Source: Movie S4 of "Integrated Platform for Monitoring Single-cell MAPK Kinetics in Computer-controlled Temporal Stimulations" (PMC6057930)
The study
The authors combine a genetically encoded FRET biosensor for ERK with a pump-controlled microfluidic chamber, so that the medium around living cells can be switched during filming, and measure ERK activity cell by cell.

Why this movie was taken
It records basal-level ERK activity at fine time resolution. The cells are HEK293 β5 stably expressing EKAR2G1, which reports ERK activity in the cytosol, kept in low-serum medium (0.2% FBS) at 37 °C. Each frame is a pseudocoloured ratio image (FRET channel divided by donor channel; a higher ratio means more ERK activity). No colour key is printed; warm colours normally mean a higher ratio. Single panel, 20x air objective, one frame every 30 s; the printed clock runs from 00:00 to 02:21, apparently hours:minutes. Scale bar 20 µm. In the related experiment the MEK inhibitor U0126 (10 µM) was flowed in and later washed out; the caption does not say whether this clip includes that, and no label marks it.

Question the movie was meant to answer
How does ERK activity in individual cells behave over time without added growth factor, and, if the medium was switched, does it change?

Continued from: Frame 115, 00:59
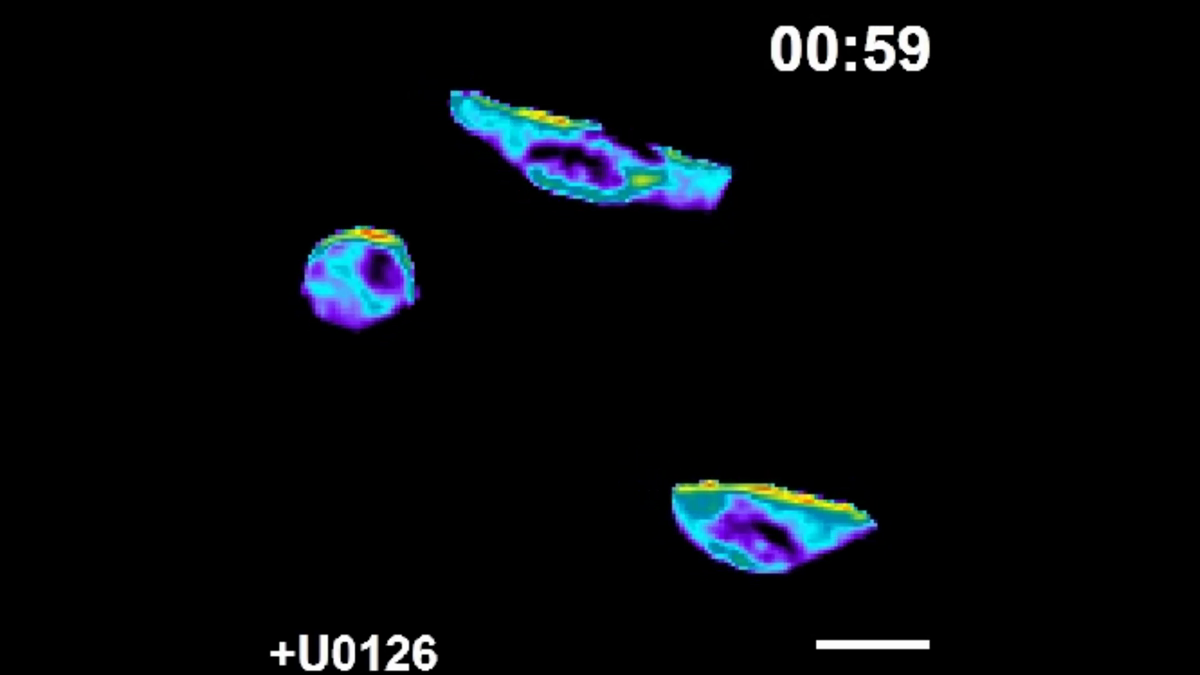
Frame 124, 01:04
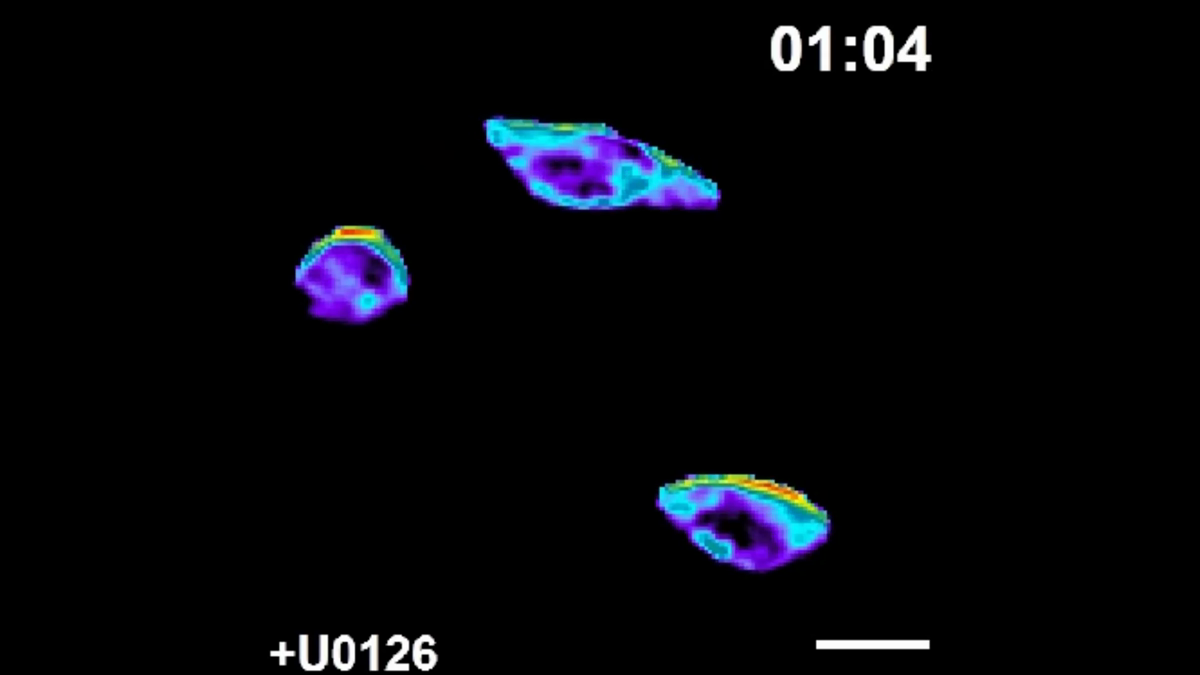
The MEK block now looks real. With U0126 preventing new ERK activation, phosphatases keep stripping phosphate from ERK and EKAR2G1, and cytosolic ratios sink further in all three cells without the rebound that followed the shared dip at 00:50. The three fall at much the same pace, losing most of their signal by about 01:03, as expected if a common drug, not each cell's own rhythm, now sets ERK activity. The round cell, which never pulsed clearly, falls with the others, so its steady ratio over the first half hour probably reflected balanced ERK phosphorylation and dephosphorylation rather than no activity. The spread cells keep a few less-low patches around their nuclei and at their ends, perhaps from sensor not yet dephosphorylated. A focus change during medium exchange could add to the fall, but its persistence over several minutes favours inhibition.

Both spread cells also shorten: the lower cell pulls in its pointed end by about 7 µm between 01:00 and 01:03, while the upper body withdraws the end nearest the round cell by about 6 µm and its blunt end tapers. Loss of ERK support for protrusion and adhesion could contribute, though contraction in response to flow is also possible. The round cell's outline shrinks too, partly because low-ratio margins fade from the display.

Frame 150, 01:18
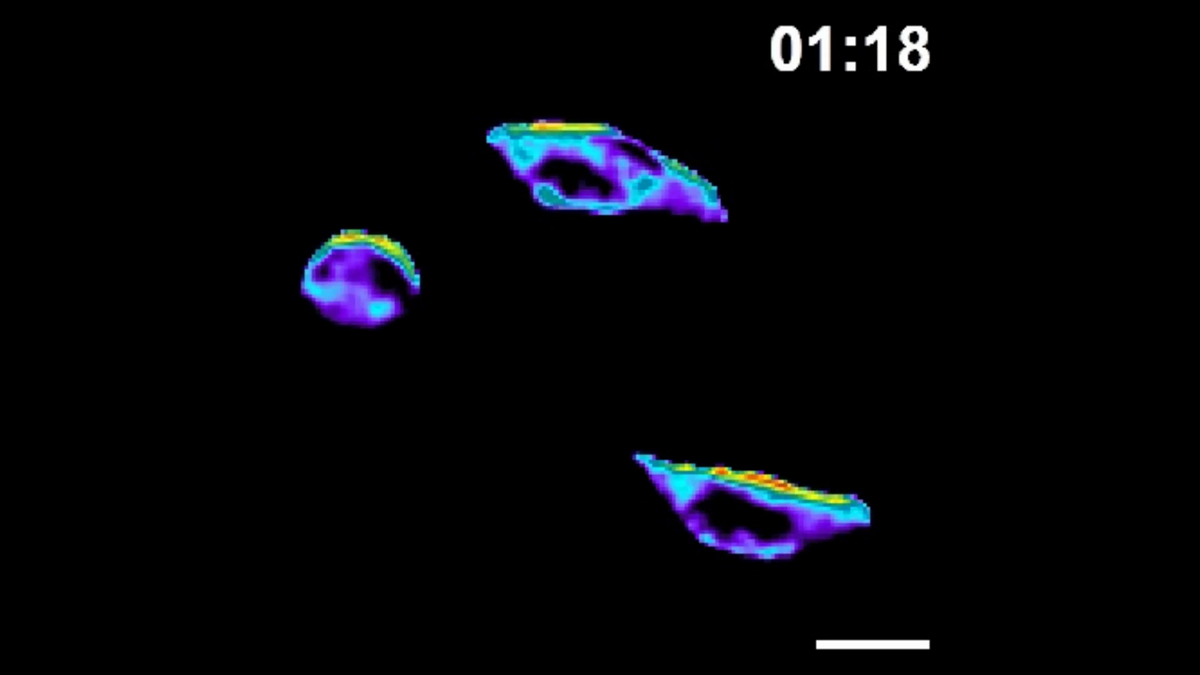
The MEK block holds ERK activity near a floor. With U0126 present, phosphatases face little opposition, so EKAR2G1 stays mostly dephosphorylated: the lower cell's ratio creeps down until about 01:13, the other two settle sooner, and neither spread cell shows a pulse like those before the drug. This supports the earlier pulses depending on MEK. The label goes off at 01:12, yet no recovery follows by 01:18. A caption disappearing need not mean washout, so drug is probably still bathing the cells; if it has been removed, residual inhibitor or slow rephosphorylation would have to explain the silence. The dark nuclear areas spread with a graded border as the surrounding ratio falls, so they probably lie below the lowest ratio displayed. That fits low ERK activity, though scarce nuclear sensor leaves their true level uncertain.

The lower cell re-elongates from 01:06, while the label is still on, and draws one end into a fine tip by 01:16. The upper body extends a short spike at 01:08–01:10, then withdraws it. Protrusion therefore does not need high ERK activity, weakening my suggestion at 01:04 that lost ERK support caused the shortening. In SKOV3 cancer cells, too, spontaneous protrusions continue at their usual frequency under MEK inhibition (PMC6220176).

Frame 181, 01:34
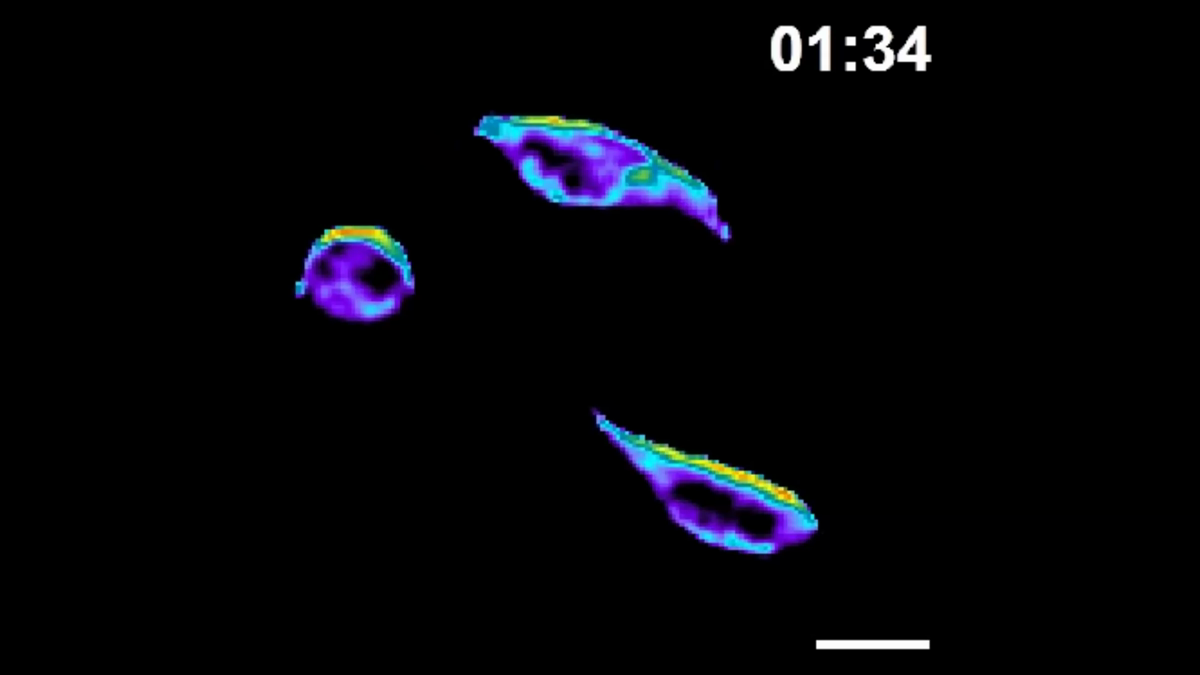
ERK activity stays near its inhibited floor, with phosphatases probably still outweighing MEK in all three cells. Small patches of the spread cells' rims rise modestly, but no rise spreads through the cytosol. The lower cell pulsed several times in its first 50 minutes, so its continued silence is unlikely to be a chance gap or slow sensor rephosphorylation. MEK most probably remains blocked because U0126 is still in the chamber; nothing in the frames marks its removal.

The lower cell nevertheless migrates. Its fine tip advances about 7 µm, mainly from 01:23, while the opposite end holds until about 01:29, then retracts about 9 µm and rounds, shifting the cell's centre by 5–6 µm. This order suggests actin-driven extension, new grip, then actomyosin contraction and rear release. The upper body broadens its far end by 01:23, then reshapes it into a narrow downturned process. Both behaviours further show that motility continues despite low ERK activity.

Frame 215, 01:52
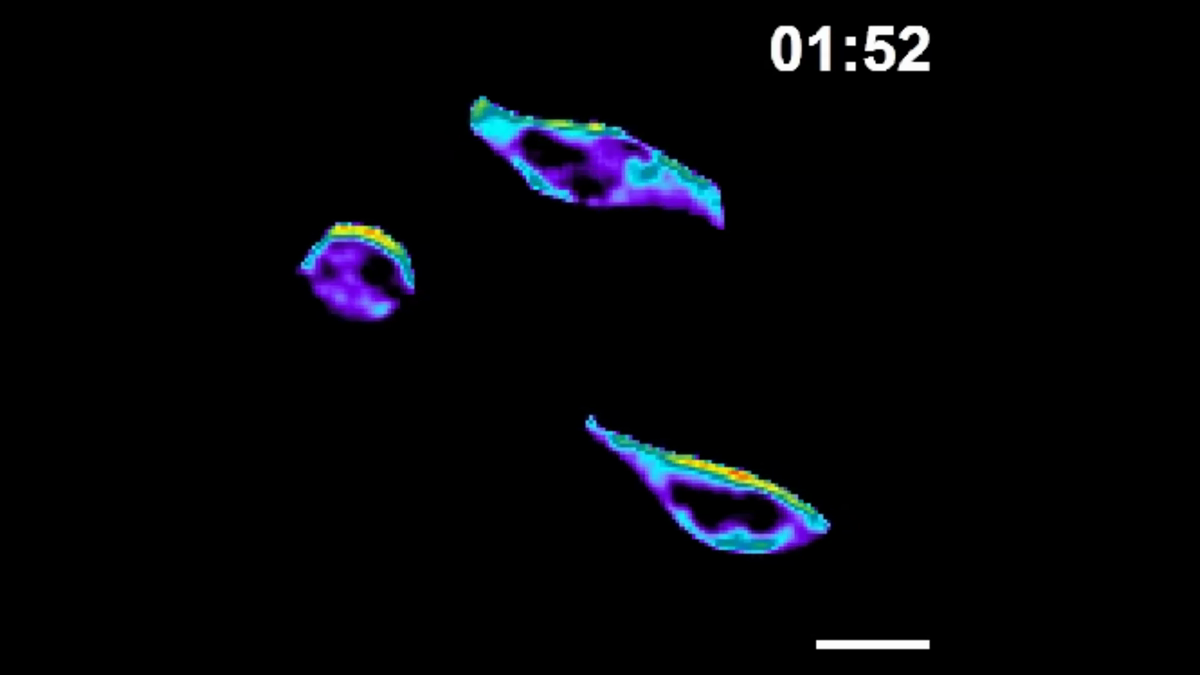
MEK still seems largely blocked: most cytosol stays low in all three cells, and the round cell even drifts slightly lower, perhaps through bleaching. Relieved negative feedback onto Raf would be expected to help ERK return once MEK is freed; no such return appears, so U0126 is probably still acting. The lower cell offers one tentative exception: cytosol along its lower margin rises to intermediate from about 01:46 and is still patchily raised at 01:52. This margin lies opposite the suspect bright edge, so misalignment explains it less easily, but thicker cytosol could, and the cell-wide change is very small. Its nuclear area stays one continuous dark gap, consistent with a ratio below the displayed range.

The lower cell slightly thickens its leading tip at 01:42, then narrows it, while its rear draws out into a point through 01:48 and shortens by 01:52, probably stretching against adhesions before letting go. The upper body repeatedly extends and withdraws both ends. Actin remodelling thus continues, but the earlier migration largely stalls.

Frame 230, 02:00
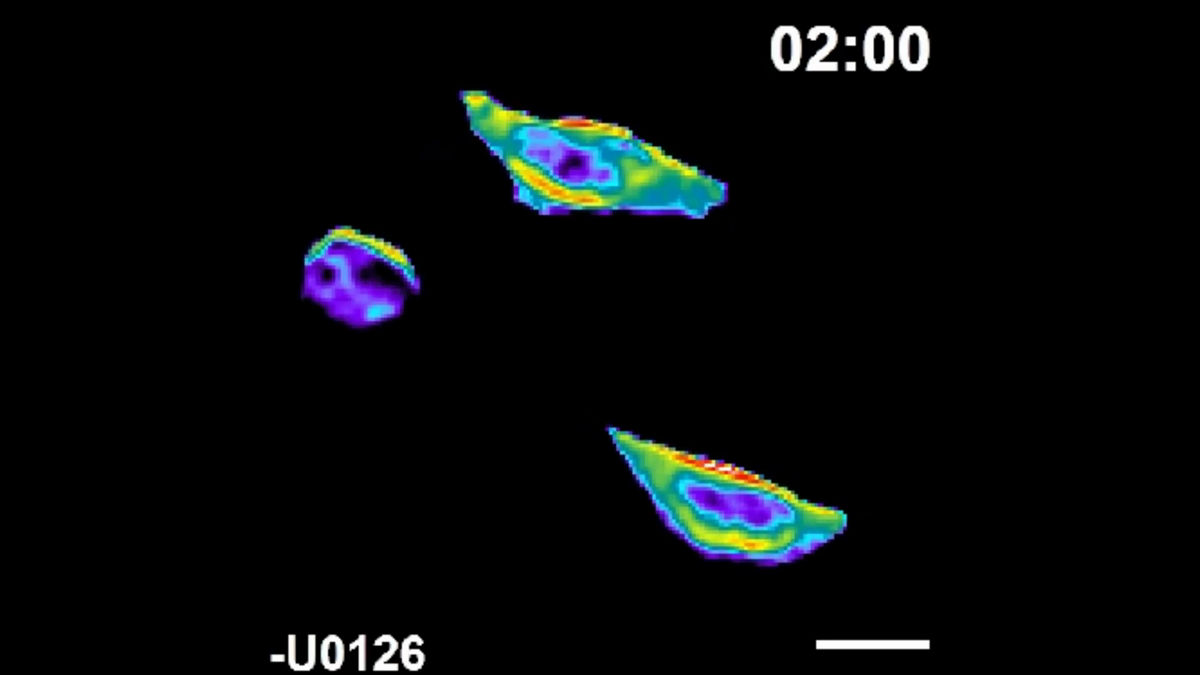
Washout releases the MEK block, and both spread cells restart ERK signalling together. The −U0126 label first appears at 01:55, so the preceding hour of silence needs nothing beyond drug still in the chamber. Cytosolic ratios remain low through 01:57, rise first in the upper body by 01:58, then climb steeply in both spread cells by 02:00, a lag of about three minutes that resembles the two-minute lag at drug arrival. Freed MEK probably rephosphorylates ERK faster than phosphatases remove phosphate. The synchrony, unlike the earlier independent pulses, fits one shared release. The height reached is only about each cell's level just before the drug, below the lower cell's early pulses, so returning basal drive could suffice; relaxed negative feedback onto Raf may add to it but is not required. The round cell stays low, perhaps because its upstream Ras–Raf drive is weak or it is unhealthy.

Both spread cells push out small processes by 01:57, before their cytosol clearly brightens, and broader margins follow by 02:00. Local ERK recovery below detection could trigger this, but so could flow during medium exchange.

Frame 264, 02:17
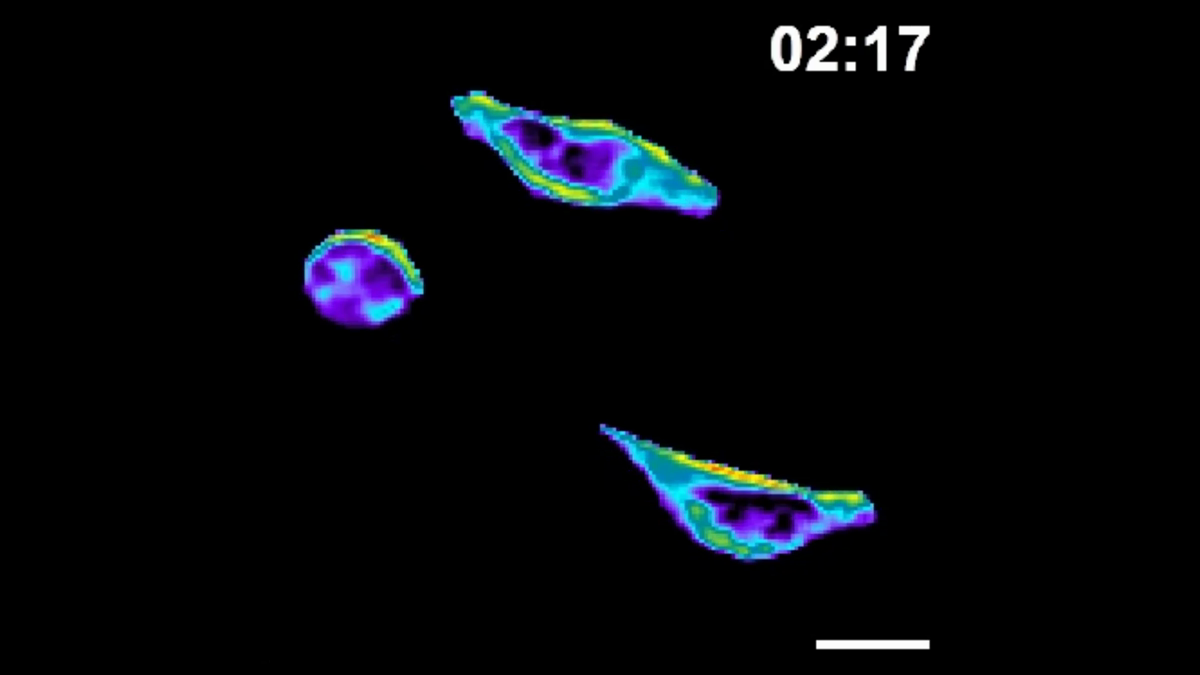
Both spread cells peak and then settle: phosphatases, probably helped by feedback that restrains Raf once ERK is active again, bring EKAR2G1 phosphorylation down. The upper body falls first, already lower by 02:02, while the lower cell peaks near 02:01, stays high to 02:03 and declines through 02:05 to 02:09. Cytosol settles at low-to-intermediate ratios, above the inhibited floor, so the surge was transient, with MEK still at least partly free. The round cell also lifts slightly, from about 02:00 to 02:07, then subsides. This is far smaller than its neighbours' response, but its timing allows a weak recovery of ERK activity.

Asynchrony then returns. The lower cell recovers modestly from 02:10, peaks near 02:13 and is falling by 02:14, just as the upper body climbs. The upper body peaks at 02:15, not far below its post-washout maximum, and eases by 02:17. That is best read as a resumed basal pulse, with the lower cell's smaller rise less certain.

The −U0126 label has vanished by 02:17 without a fall to the floor, as if labels merely announce each switch. The lower cell lengthens its blunt end into a narrow process by 02:09 as its ratio falls, while the upper body's hooked tip at 02:14 coincides with its rise, so protrusion again tracks ERK inconsistently.

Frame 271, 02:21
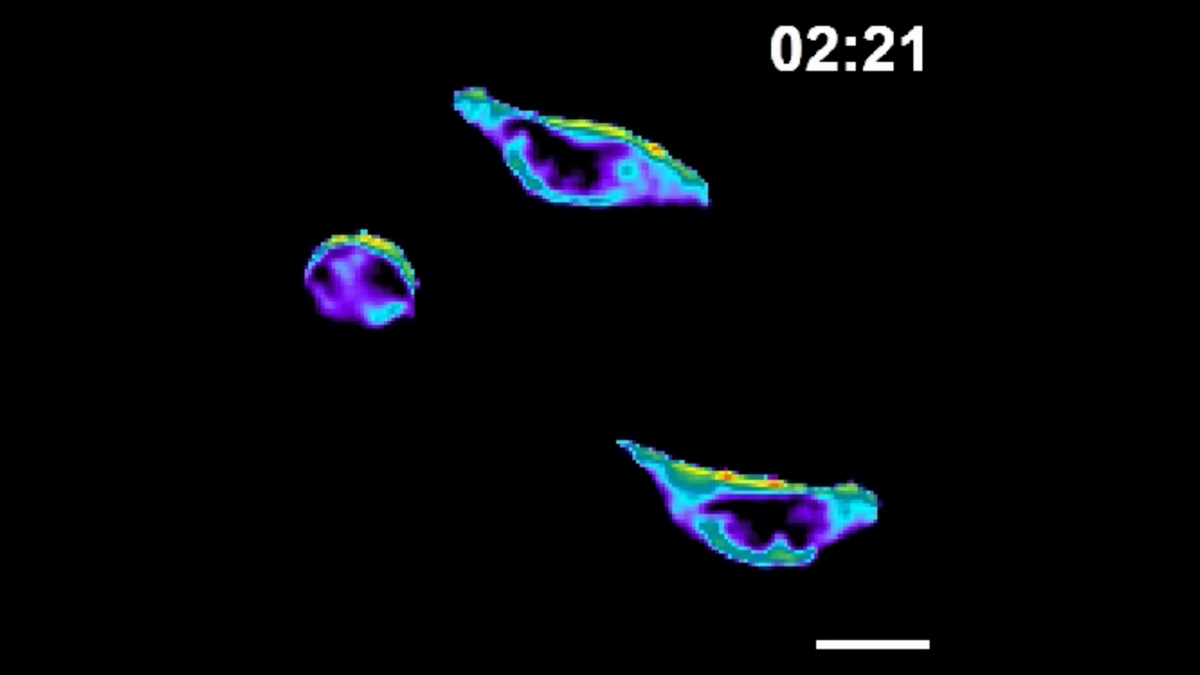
ERK activity keeps falling after the post-washout activity, as phosphatases probably stay ahead of the released MEK. The upper body falls most, continuing down from its 02:15 peak: cytosol along its lower margin drops by about 02:19, and by 02:21 its overall ratio is back at the level it held under U0126. The lower cell slips only slightly and stays above its own inhibited floor. The round cell also drifts down, so focus or bleaching could contribute. The upper body's low point may be just a trough between pulses, since its ratio was high only six minutes earlier; the movie ends too soon to tell.

The lower cell steadily withdraws its fine tip by about 3 µm, while its opposite end raises a small spike around 02:19 and absorbs it by 02:20, probably through brief actin-driven protrusion.

Overall, the spread cells showed independent basal ERK pulses in low serum, U0126 suppressed them, and washout brought a synchronous, transient recovery followed by at least one further pulse in the upper body. The round cell rose only slightly after washout.

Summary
EKAR2G1 reports the balance between MEK-driven ERK activity and opposing phosphatases in the cytosol of these HEK293 cells. In low serum, the two spread cells' ratios rose and fell independently. The lower cell probably pulsed near 00:08, 00:19, 00:31 and 00:45, strongest in the first two, with a partial rise at 00:53. The upper cell body rose at other times, notably 00:10, 00:16, 00:28, 00:39 and 00:55. The round cell never pulsed clearly but sank from about 00:36 to 00:51. All three baselines drifted down before any drug.

The +U0126 label appeared at 00:55. With MEK blocked, phosphatases lowered the ratio in all three cells together from 00:57, and it stayed low for nearly an hour without clear pulses. The −U0126 label appeared at 01:55. Both spread cells surged together by 02:00, to about their level just before the drug, and fell by 02:09. The upper body rose again to a peak at 02:15 but was back at its inhibited level by 02:21; the lower cell ended slightly above its own. The round cell lifted only slightly after washout.

The spread cells kept protruding and retracting in every phase. Before the drug, the lower cell's visible area tended to rise with its ratio, but the upper body's did not, so shape change did not track ERK activity consistently.

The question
The movie answers partly. Without added growth factor, ERK activity probably fluctuates in each spread cell on its own schedule: their ratios show almost no simultaneous correlation before the drug, and at 00:44 the upper body dips while the lower cell is near its peak. The medium was switched, and the labels mark when each switch began, not how long the drug was present. The shared, sustained fall from 00:57 to 01:55 shows that the basal ratio depends largely on MEK, and the surge at 02:00 shows reversibility in the spread cells. Three cells, no ratio scale, channel misalignment and possible focus changes or bleaching limit the answer; the early downward drift makes bleaching a real concern for the final levels. Small pulses and the low ratios at 02:21, which may be a trough, are the least certain.

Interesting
First, the spread cells pulsed independently before U0126 but surged together after washout, then fell out of step again. Releasing one shared block could synchronise them, with relaxed negative feedback onto Raf perhaps contributing; the surge did not exceed earlier pulses, so an extra rebound is not required. I am fairly sure of the synchrony, unsure of the mechanism. Test: vary inhibitor duration in many cells, with a feedback-resistant Raf, a phospho-dead sensor and mock medium switches.

Second, the lower cell's centre shifted 5–6 µm around 01:23–01:34, tip first and rear later, with its ratio near the floor. Actin and adhesion turnover may run on Rac, Rho and integrin signals without much ERK activity; in SKOV3 cells, MEK inhibition left spontaneous protrusions at their usual frequency, and protrusions can themselves trigger ERK pulses (PMC6220176). I am fairly sure of the movement, but one cell cannot show whether its speed is normal. Test: track many cells with and without U0126, adding Rac or ROCK inhibitors.

Third, the round cell's ratio fell with the drug but barely rose after washout, and it had been declining beforehand. It may have lost upstream drive, perhaps through weak adhesion, or be mitotic or unhealthy. I am unsure. Test: use viability and chromatin markers, then add EGF after washout.

